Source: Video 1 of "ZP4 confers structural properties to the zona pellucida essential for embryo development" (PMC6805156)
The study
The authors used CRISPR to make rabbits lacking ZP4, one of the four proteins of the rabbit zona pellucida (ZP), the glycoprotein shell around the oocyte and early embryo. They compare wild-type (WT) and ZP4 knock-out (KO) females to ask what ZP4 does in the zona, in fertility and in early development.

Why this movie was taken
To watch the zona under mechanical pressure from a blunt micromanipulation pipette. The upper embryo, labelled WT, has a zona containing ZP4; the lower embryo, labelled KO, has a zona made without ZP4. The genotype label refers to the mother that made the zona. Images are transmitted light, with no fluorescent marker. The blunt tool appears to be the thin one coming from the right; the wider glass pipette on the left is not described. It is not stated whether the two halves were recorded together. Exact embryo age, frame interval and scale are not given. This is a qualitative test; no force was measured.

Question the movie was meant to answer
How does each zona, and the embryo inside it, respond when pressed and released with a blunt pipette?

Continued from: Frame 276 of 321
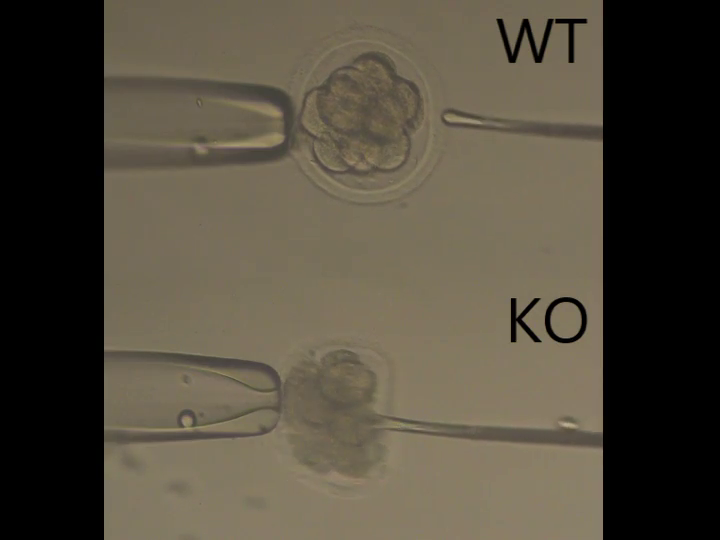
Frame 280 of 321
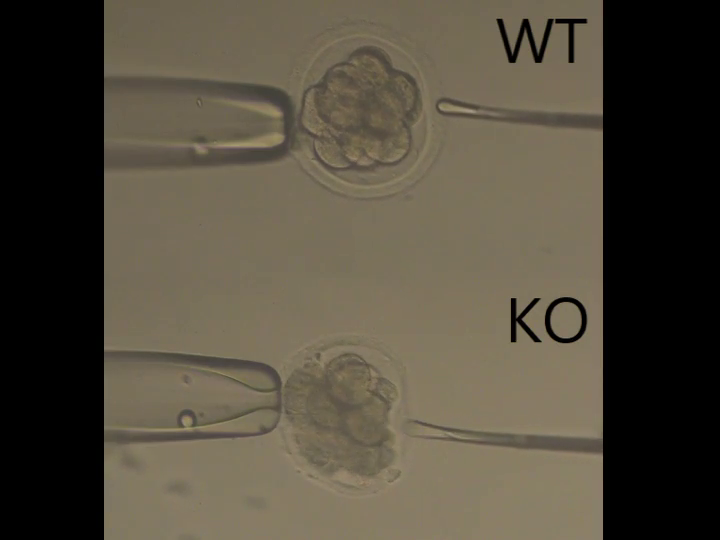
The KO zona is now reopening rather than merely shifting as a whole. As the tool backs out, the shell widens along the pressing axis, mostly in one quick step followed by a much slower advance. Its shoulder away from the tip rounds, but the side near the tip stays rather flat. The remaining ZP proteins thus probably still form an elastic network, helped outward by fluid and decompressed cells. The tip now sits at the wall's outer edge, so the delayed second stage remains untested.

The KO blastomeres spread after the wall and first present a straight, flattened front. At least one then shows a rounder outline, as expected if cortical tension is restoring its shape. Returning focus shows distinct borders and no escaping cell, arguing against gross lysis. The small bodies on that side are visible again.

The WT embryo shifts along with the sideways-moving tip, which overlaps the faint outermost layer, possibly outer zona or oviductal mucin coat. The inner border stays smoothly curved, so this contact probably drags the shell without denting it.

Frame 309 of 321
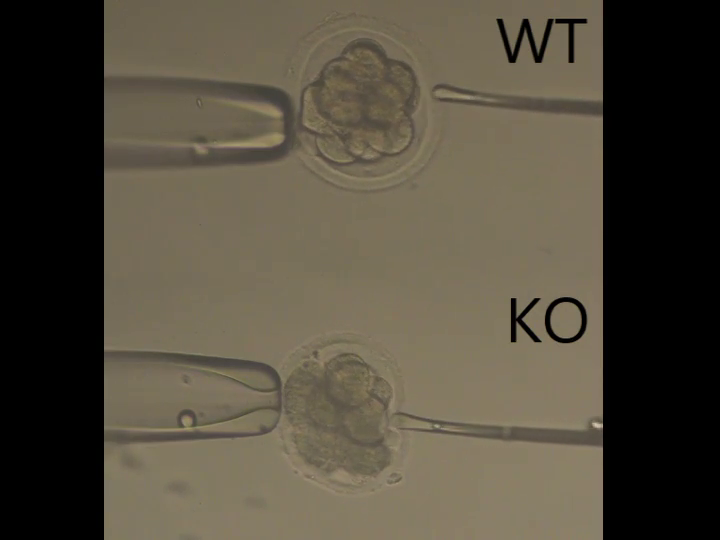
The KO zona completes its third recovery, again in two stages but with the slow one cut short. Its remaining flat side creeps outward only until the tip clears, then swings out, so the slow stage lasts about seven frames after the fast rebound, against about 21 and 10 after the first two presses. The slightly oval outline then stays stable until the tool returns. The delay is therefore not a fixed property of this shell. Repeated loading may have made the wall easier to reopen, or it may depend on how the wall infolds, on tip contact or on suction. The remaining ZP proteins clearly still support shape recovery, with no sign of fatigue. A fourth press then indents this wall locally, and the nearby blastomeres and the small rounded body beside them begin to yield inward; no tear or escaping cell is visible.

The WT zona is pressed a sixth time, closing the gap under the tip and flattening the adjacent blastomeres. It holds steady under load, then springs out as the tool retreats, reopening the gap and letting the cells round again. This fits elastic recoil, with returning fluid, although the tip still overlaps its outer edge.

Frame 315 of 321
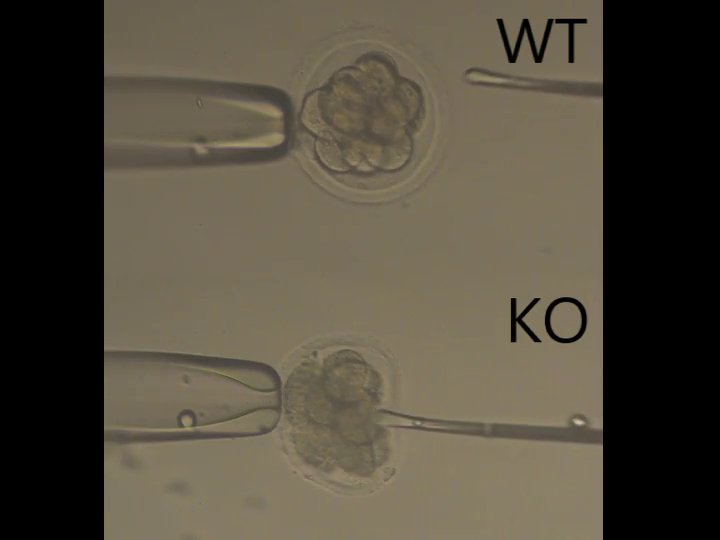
The WT zona completes its sixth recovery: as the tool clears it, the shell is nearly circular, with an open perivitelline gap and distinct, rounded blastomeres. Midway through the interval the shell and cells shift together along the holding pipette, with little change of shape. The embryo is thus probably settling back once the tip no longer pushes or drags its outer layer, rather than recoiling further. Even after repeated loading, this wall shows no visible set, as expected of reversibly strained cross-linked filaments.

The KO zona barely changes at first, then yields as the tool advances again. Its tool-facing side flattens, the indentation deepens, and the blastomeres shift toward the holding pipette with a notch at the tip. The small body outside the cells again moves in with the wall, so load is probably reaching the cells through infolded zona. No tear or escaping cell is visible, but the blurred tip region still cannot exclude puncture, and recoil from this fourth press remains untested.

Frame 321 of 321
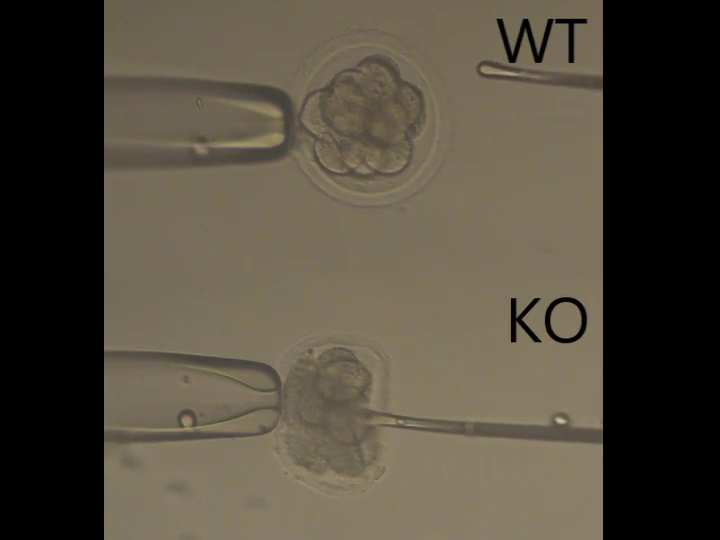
The KO zona ends the movie under load, still yielding to its fourth press. It shortens steadily along the pressing axis as the tool keeps moving in, and is still shortening at the last frame, so it has not reached a limit where it resists the push. Its tool-facing side straightens and turns a squarer shoulder above the tip, as expected of a pliable wall flattening and bending at its edges. The blastomeres crowd toward the holding pipette with blurred borders, while fluid space remains between them and the wall at that shoulder, so force probably still reaches them through infolded zona. No tear or escaping cell is visible, but puncture cannot be excluded and this recoil goes unseen.

The WT zona stays nearly circular with its gap open, shifting slightly as a whole.

Across the movie, WT recovered promptly from six presses, whereas KO recovered from three, each time in two stages and with a shorter delay each time. This fits ZP4 supporting zona resilience, but single embryos, unequal loading and unmeasured force leave that a suggestion.

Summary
The zona pellucida is a shell of cross-linked ZP filaments laid down around the growing oocyte. It holds the blastomeres in fluid and bears outside loads for them. At rest (frame 1), the WT zona was round, with a clear perivitelline gap; the KO zona looked fainter and less regular. Under load, each wall bent inward, probably displacing fluid before the cells deformed.

WT was pressed six times, each time becoming nearly circular soon after the tool cleared (by frames 55, 96, 152, 200, 268 and 315), so its network probably stores strain elastically. KO flattened broadly, bulged beside the holding pipette and let the tip indent its cells, probably through infolded wall. It recovered from three presses in two stages: a fast partial rebound, then slow creep in a D shape ending in an outward swing to a slightly oval outline. The slow stage lasted about 21, 10 and 7 frames in turn (complete by about frames 79, 164 and 284). Its fourth press was still deepening at frame 321. Neither zona visibly tore and no blastomere escaped.

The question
The movie answers this partly. Both zonas deform and recover. WT re-rounds promptly, even after its deepest local fold (frames 112–152), and its blastomeres regain rounded, distinct borders. KO is driven into deep, broad flattening (frames 38–55, 130–152, 249–276) and returns late, though faster each time. Its cells are squeezed into a narrow band, then spread back.

This is consistent with ZP4 supporting zona resilience. It does not prove that KO is softer. The tip went roughly 40–50% of the way across the resting KO outline but only about 30–35% across WT, and KO was held longer in its first three presses. At matched moments (frames 112, 120 and 240) the tip was at least as far into the WT outline. Force was unmeasured, each genotype is one embryo, and comparing recovery times assumes both halves play at the same rate. Hidden puncture or cell damage remains possible.

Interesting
1. KO crept outward while flat, then swung out, and the slow stage shortened with each cycle. This could be snap-through of a thin, buckled shell, conditioned by repeated bending, or slow relaxation of the matrix; whole-oocyte tests and modelling elsewhere separate fast fluid outflow from slow relaxation of zona glycoproteins (PMC7979617). I am fairly sure of the two stages and unsure of the cause; in the third cycle the tip was still near the wall. Matched indentation of isolated, emptied zonas, varying depth, hold time and rest, would separate wall mechanics from cell and fluid rebound.

2. A pale body between the KO cells and wall becomes a distinct sphere as the wall reopens (frames 78–80), and rounds up again at each later release. Before the first press only a pale, featureless notch is visible there, so it may be a polar body squeezed into view or a pressure-induced bleb or fragment. My confidence in its origin is low. Membrane and DNA dyes, a viability dye and focal stacks before and after pressing would help. The irregular particle on the outer surface was present from frame 1 and is separate.

3. The WT shell shifted with the sideways-moving tip while its inner border stayed smooth (frames 276–280), so its faint outermost layer may be adhesive. No separate coat is clearly resolved beyond the zona's outer edge. Oviductal material could contribute: rabbit oviductin added to pig oocytes stays in the outer third of the zona (PMC5013273). This is tentative. Staining for oviductin and mucin, and indentation before and after removing the outer layer, could test its contribution.

